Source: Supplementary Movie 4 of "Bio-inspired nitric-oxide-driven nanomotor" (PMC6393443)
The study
The authors make particles, which they call nanomotors, from hyperbranched polyamide (HPAM) and L-arginine. L-arginine can be converted to nitric oxide by reactive oxygen species or nitric oxide synthase. They study the particles in hydrogen peroxide solution and with cultured cells.

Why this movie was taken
To film HLA10 particles (L-arginine to HPAM mass ratio 10; about 170 nm by electron microscopy) in a cell environment, by confocal laser scanning microscopy. The matching supplementary figure lists three conditions: PBS without cells, MCF-7 human breast cancer cells, and MCF-7 cells with 0.002% hydrogen peroxide added as extra reactive oxygen species. The file opens with a title card, "HLA10"; the final frame is greyscale. HPAM is fluorescent, but the paper does not say which channel is shown here, so grey levels should not be assumed to report a marker. The order of conditions within the file is not confirmed. Frame interval and total time are not given; no scale bar is visible in the two frames seen.

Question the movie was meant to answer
How do the particles behave in each of these surroundings, and does the behaviour differ between them?

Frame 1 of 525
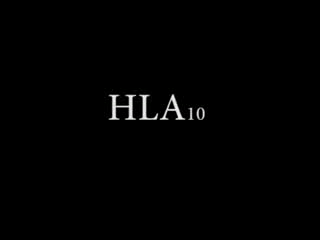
The system pairs HLA10 particles, made of hyperbranched polyamide carrying L-arginine, with MCF-7 breast cancer cells that could supply the chemistry to consume that arginine. In cells generally, nitric oxide synthase uses oxygen and NADPH to turn L-arginine into citrulline and nitric oxide, while hydrogen peroxide and other reactive oxygen species can oxidise its guanidino group to release nitric oxide without the enzyme. Tumour cells often make extra reactive oxygen species, and peroxide can cross their membranes, so a particle outside a cell might react with what leaks out, whereas the synthase would mostly act on arginine reaching the cell interior. The authors' idea is that nitric oxide release drives the particle.

PBS without cells should show passive behaviour, MCF-7 cells add their own oxidants and enzyme, and added peroxide tests whether more oxidant changes the motion. At about 170 nm, a particle jostles strongly by Brownian motion and is smaller than the confocal can resolve, so drift, convection, clumping and sticking to cells must be weighed against propulsion.

For now, only the title "HLA10" is shown. No particle or cell is visible, so this frame names the formulation but gives no starting state or condition.

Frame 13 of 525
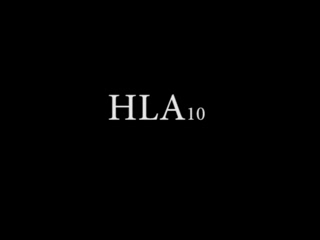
The particles and cells remain out of view: the HLA10 title is still showing, so these frames record no motion, uptake or reaction, and they tell us nothing yet about how the particles behave in any of the three surroundings. The blank background is part of the title card, so it should not be read as a particle-free or cell-free PBS field, and the starting condition is still unknown.

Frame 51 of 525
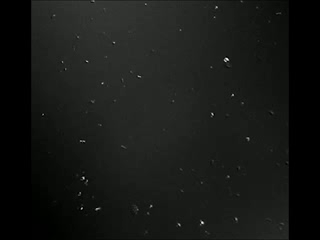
The particles are now in view, scattered singly and in small groups through fluid with no recognisable MCF-7 cells: nothing has the broad, spread body and nucleus of an attached breast cancer cell. That fits the PBS condition, though no label confirms it and cells could lie outside this field or focal plane. If it is PBS, the particles have neither nitric oxide synthase nor a cellular source of oxidants, so their arginine should stay largely unconverted and Brownian motion and fluid drift should dominate.

Many specks are paired, elongated or much larger than their neighbours, so some are probably aggregates; in other colloids, salt screens surface charge and lets particles stick. Clumping matters because larger bodies diffuse more slowly. The one-sided shading suggests transmitted-light relief, so brightness should not be read as HPAM content or nitric oxide. With only one particle field so far, motion cannot yet be judged.

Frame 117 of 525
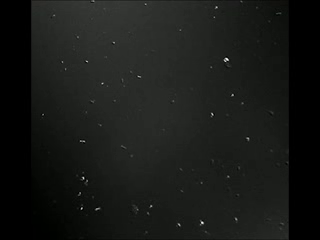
Most of the visible particles and clumps are held in place: the bright singles, pairs and loose clusters keep the same positions and spacing throughout. A free 170 nm sphere in water should diffuse at roughly 2–3 µm²/s, so unless this interval is very brief, these bodies have probably settled and stuck to the dish. Arginine's positively charged guanidino group could help bind them to negatively charged glass. This narrows my earlier picture: Brownian motion is visible only in a loose minority.

That minority does wander. One particle comes into focus beside the short rod-like clump about midway through, passes the rod's end, turns back and moves out again, blurring and sharpening as it goes. Another shifts along the lower margin, dipping out of view and returning. Reversals with focus changes fit diffusion in three dimensions near the dish. The fixed pattern rules out appreciable stage drift, but stuck particles cannot report flow.

No sustained directed run is visible, as expected for PBS, but adhesion would also hide weak thrust from nitric oxide release. There are still no recognisable MCF-7 cells.

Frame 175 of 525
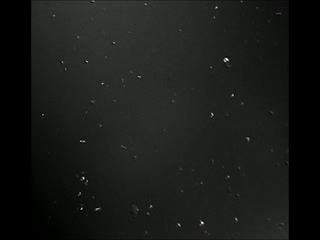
One loose particle has now been caught, while at least two others keep wandering among particles already stuck to the dish. The particle beside the rod-like clump first swings back toward the rod, then away to its farthest point while dimming, and returns. From about frame 145 it stays fixed: its steps fall from about 1% of the field height per new image to about a tenth of that. Probably it has touched down and stuck, as most of its neighbours had before filming.

The particle along the lower margin continues in uneven steps, crossing about a sixth of the field since frame 83 before it leaves view. Another enters at the left margin and zigzags inward, turning back several times. For both, the mean squared displacement grows nearly in proportion to time over short intervals, as in Brownian motion, although gentle flow may add to the first particle's one-way progress. Dozens of immobile neighbours rule out stage drift.

Still without visible MCF-7 cells, this field shows diffusion ending in adhesion and no clear propulsion. That fits PBS, where little arginine should be converted to nitric oxide.

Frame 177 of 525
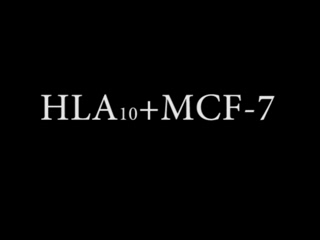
The particles are about to be shown with MCF-7 cells: the bodies stuck to the dish hold their positions to the end of the first segment, then a title reading "HLA10+MCF-7" replaces them. The first segment, titled only "HLA10", was therefore almost certainly the cell-free PBS condition. It leaves a baseline of mostly anchored particles and clumps, a few loose ones that wander, and one that wandered and then stuck.

That baseline complicates the comparison, because wandering occurs without cells or added oxidant. If more particles move near cells, nitric oxide made from their arginine is one possible cause, but altered attachment is another. A protein coat can weaken a particle's adhesion, as plasma antibodies do for other polymer particles (PMC5579729), or strengthen it, as serum does for a nanoscale probe touching a cell (PMC5382918). Propulsion would be better supported by loose particles keeping a direction for longer than diffusion allows, without neighbours drifting the same way. No cells are visible yet, so their effect is still untested.

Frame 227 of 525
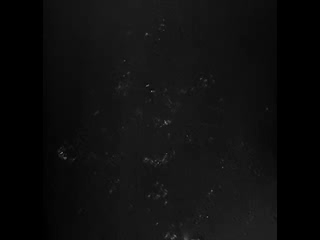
MCF-7 cells are probably now organising where the bright bodies sit. In this first view of the "HLA10+MCF-7" condition, granules gather in patches, an arc and a partial ring around a darker centre, unlike the scattered particles and clumps of the cell-free segment. Cell outlines and nuclei are not clearly resolved, so reading these groups as cell margins or granule-rich cytoplasm around nuclei is an inference.

Some granules may be HLA10 bound to cells or taken up; in other systems, arginine-rich particles bind negatively charged surface proteoglycans and enter by endocytosis. Others could be the cells' own lipid droplets or vesicles, which also stand out in transmitted-light relief, and simple clumping remains possible.

This matters for motion: dynein and kinesin can pull vesicles along microtubules in directed runs, so persistence alone, which I earlier treated as support for propulsion, is not enough inside cells. With only one view of this field, neither movement nor nitric oxide release can be judged.

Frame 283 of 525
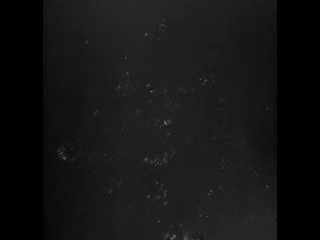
The granules associated with the probable MCF-7 cells stay confined to their patches while loose particles diffuse around them, and one of these is caught. The arc and partial ring keep their places as individual granules change spacing, and a few singles creep a short way. Neighbours stay put or move differently, so stage drift or bulk flow does not explain this. Tethered jiggling on a membrane or confinement in crowded cytoplasm probably does, with small motor-driven steps possible if the granules are in vesicles.

A bright particle near the right margin wanders back and forth beside a row of granules, then becomes fixed from about frame 250, much as a particle was caught in PBS. Another starts close to a granule group, shifts out into open space with reversals and fades near frame 265. Soon afterward a particle appears farther out and stays there, either the same one back in focus or a replacement. A central group flickers without clearly leaving.

The granules jiggle more than the stuck particles did in PBS, although this dimmer image makes positions noisier. No sustained directed run is visible, so weaker attachment or the cells' own vesicle motion could suffice without nitric oxide propulsion.

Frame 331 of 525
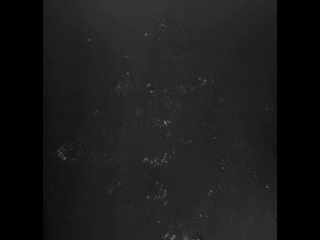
Most granules associated with the probable MCF-7 cells remain held: the arc, partial ring and central cluster keep their shape and place, with only small rearrangements inside them. This strengthens the case for confinement, by binding to the cell surface or by crowded cytoplasm, over free swimming.

The single in open space outside the granule groups is still there. It wobbles back and forth, dims and returns, and its displacement soon stops growing with time. That fits a loose tether or a small trap better than free diffusion or steady thrust.

The clearest mover is a body that enters the plane near the left margin midway through, at first as a blur with rings, sharpens to a compact bright spot and reaches the edge within about ten frames. Because the anchored groups do not follow, stage drift is excluded. Its rings mean that defocus made it look large; when sharp it is about as compact as the other loose bodies, though brighter, so it could be a particle, a small clump or debris. Sinking or rising through the plane, local flow or propulsion could each carry it, and so brief a passage does not separate them, so nitric oxide-driven motion remains undemonstrated.

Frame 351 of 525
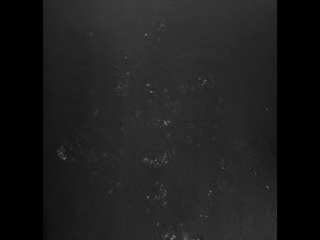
The loose particle in open space outside the granule groups is wandering rather than swimming, while the granules associated with the probable MCF-7 cells stay confined. This single reverses direction several times, dims almost out of view late in the interval, and reappears on the other side of its earlier path. It ends farther from its start than before, toward the top of the field. Reversals combined with fading fit three-dimensional diffusion, perhaps slowed near the dish or a cell surface. The larger excursion weakens my loose-tether reading, although a particle swap during the dim phase is possible.

The arc, partial ring and clusters hold their places, so stage drift cannot explain this wandering. A single near the lower margin shifts slightly, and an elongated speck right of centre dims and returns, consistent with small local movements and tilting through focus. Nitric oxide release could add to random motion without giving it a direction, but showing that would need timed tracks compared with the few loose particles in PBS.

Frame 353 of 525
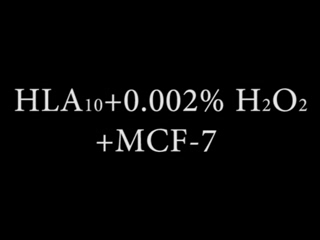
The particles and MCF-7 cells are now to be shown with extra oxidant: the cell segment ends after frame 351 and a title reading "HLA10+0.002% H2O2+MCF-7" replaces it. This settles the order as cell-free, cells, then cells plus peroxide. The second segment leaves a baseline of confined granules, a few loose wanderers, one of them caught, and no sustained directed run.

If weight per volume, 0.002% is roughly 0.6 mM, which should add oxidant outside cells as well as within them, so loose particles could in principle release more nitric oxide. The authors' bubble films of HLA10 use 5–20% peroxide, at least 2,500 times more, so bubble-driven motion cannot be assumed here. Cells elsewhere clear peroxide with catalase and peroxiredoxins, so the dose may fall during filming.

Such a dose can also stress cells, causing rounding, blebbing or detachment that would shift attached particles without propulsion. With no listed peroxide-only condition, oxidant and cell effects cannot be fully separated. No response is visible yet.

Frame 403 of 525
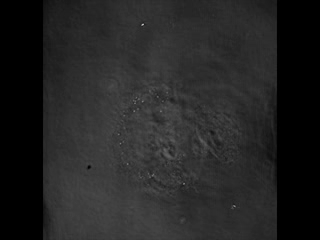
The MCF-7 cells now show their own structure. In this first view with peroxide, one or two broad, flat cells have grainy cytoplasm and darker, ridged central features that may be nuclei with nucleoli. Bright granules lie mostly in an arc along one side of the larger textured area and in a patch at its lower edge, with few in the open space. This strengthens the earlier inference that cells organise such arcs, either at their margin or in granule-rich cytoplasm inside a thin, unresolved skirt. Bound or internalised HLA10 and the cells' own vesicles remain alternatives.

No obvious rounding or blebbing is visible, so any peroxide stress has not grossly collapsed these cells, though exposure time is unknown. The few bodies outside, including a compact dark one that may be debris or a clump, are the best candidates for free motion, since granules in cells can be carried by motors. As a new field with one view, it cannot yet show whether added oxidant changes movement.

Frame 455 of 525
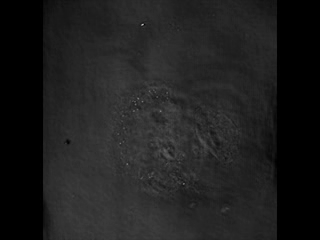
With peroxide present, the bodies outside the MCF-7 cells are clearly mobile, while granules in the cell arc and lower patch remain confined, with only small rearrangements. The compact dark body moves away from the cell, turns back, and repeats this while working toward the top of the field. It ends about a seventh of the field from its start, a distance similar to that of the loose particle along the lower margin in PBS.

At least two bright bodies wander below the cells. One goes down, back up and sideways, blurring and partly sharpening again; the other zigzags with repeated focus changes, at times just under the cell edge. A third passes briefly at the right margin.

The main paths share no direction, and the bright body above the cells stays stuck, so neither uniform drift nor stage motion moves them. The dark body's mean squared displacement grows in proportion to time, as in a random walk. Nitric oxide could enlarge such a walk, but nothing here shows thrust, and it is not certain that these bodies are HLA10.

The cells show no obvious rounding, blebbing or retraction, so gross detachment is not what moves these bodies.

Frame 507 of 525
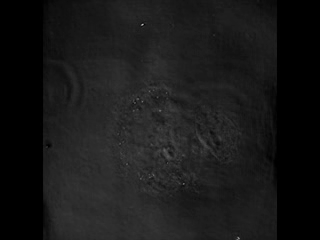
With peroxide present, the loose bodies outside the MCF-7 cells keep moving, but not like steady swimmers. The compact dark body first continues toward the top of the field, then reverses, moves out and hovers near the left margin. It also switches between dark and part-bright, so focus or tumbling sets its contrast, which therefore cannot tell us what the body is. The bright body below the cells sharpens into focus and wanders downward with sideways reversals to the lower edge. Other bright bodies appear below the cells and fade again, and one comes into view between the dark body and the cell, so more than two are loose here.

Midway, faint rings appear beside the cell arc and travel toward the left margin, probably the defocused image of something larger floating at another depth. They keep going without slowing while the dark body hovers, so one shared flow does not explain both. The dark body's mean squared displacement still rises in proportion to time, the mark of a random walk.

The arc and lower-patch granules stay confined, and the cells show no rounding or blebbing. Several loose bodies are thus evident here, but nitric oxide propulsion is not.

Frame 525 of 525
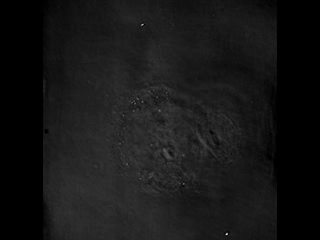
With peroxide present, the loose bodies outside the MCF-7 cells still wander. The dark body moves back toward the cell and the top of the field, then returns to the left margin and ends there, switching between dark and part-bright on the way. It initially travels opposite to the faint rings, which keep going outward until they leave, further evidence that the two do not share one flow. The bright body below the cells steps sideways and back. A second bright body, between the dark one and the cell, wanders through repeated focus changes and is still in view at the end.

The granule arc and lower patch stay confined, with no obvious rounding or blebbing, so binding or crowded cytoplasm still outweighs any thrust there.

Across the movie, loose wanderers occur in every condition: a few among mostly stuck particles in PBS, a few around confined granules with cells, and several that take larger steps in the peroxide field. These steps look random in direction. Differences in magnification, adhesion, depth or body size could explain the contrast; nitric oxide might add to it, but propulsion is not demonstrated.

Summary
HLA10 carries L-arginine, which nitric oxide synthase or reactive oxygen species can convert to nitric oxide; the authors propose that its release drives the particle. Frame numbers are the only times available. In the first segment, almost certainly PBS (about frames 51–175), most particles and clumps stayed fixed, probably stuck to the dish, but at least three wandered; one of these, beside a rod-like clump, became fixed from about 145. With MCF-7 cells (about 227–351), granules grouped in patches, an arc and a partial ring, probably organised by poorly resolved cells. They shifted only locally, while loose particles wandered, one was caught near 250, and a defocused body passed through. With cells plus peroxide (about 403–525), the cells were recognisable and their granules stayed confined. A dark body and several bright ones outside them wandered with reversals and focus changes, while another stayed stuck. The cells showed no obvious rounding or blebbing. Nitric oxide was not measured.

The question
Partly. The mix of behaviour differs: mostly anchored with a few wanderers in probable PBS (51–175), confined granules with a few wanderers near cells (227–351), and several wanderers with larger steps in the peroxide field (403–525). Typical steps per new image are about 1–1.6% of the field height for moving PBS particles and about 2–2.5% with peroxide, but magnification and frame interval are unknown and may differ. The longest tracks in both have mean squared displacement rising roughly in proportion to time, as in diffusion. A later L-arginine nanomotor study instead took a parabolic rise as evidence of self-propulsion (PMC7856908). Each condition is one field, few bodies move, and HLA10 cannot be told from vesicles or debris. Propulsion is neither demonstrated nor excluded, since it could enlarge a random walk, and no speed ranking is justified.

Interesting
First, wandering particles are caught in PBS (about 145) and beside cells (about 250). Adhesion is therefore probably active in both, so the share of moving particles may report sticking rather than thrust. The stops are clear; their cause is inferred. Varying the surface coating and comparing particles without arginine would test this.

Second, cell-associated granules jiggle more than stuck PBS particles but stay in place (51–175 versus 227–351). They could be bound HLA10, endosomes or the cells' own vesicles, and a dimmer image adds some noise. Membrane and lysosome dyes with HPAM fluorescence, plus particle-free cells, would identify them.

Third, the cells keep their broad shape with peroxide (403–525), perhaps because they clear it or because filming is short. The shape is fairly certain; the cause is a guess. A peroxide sensor, catalase inhibition and longer filming with a viability dye would help.

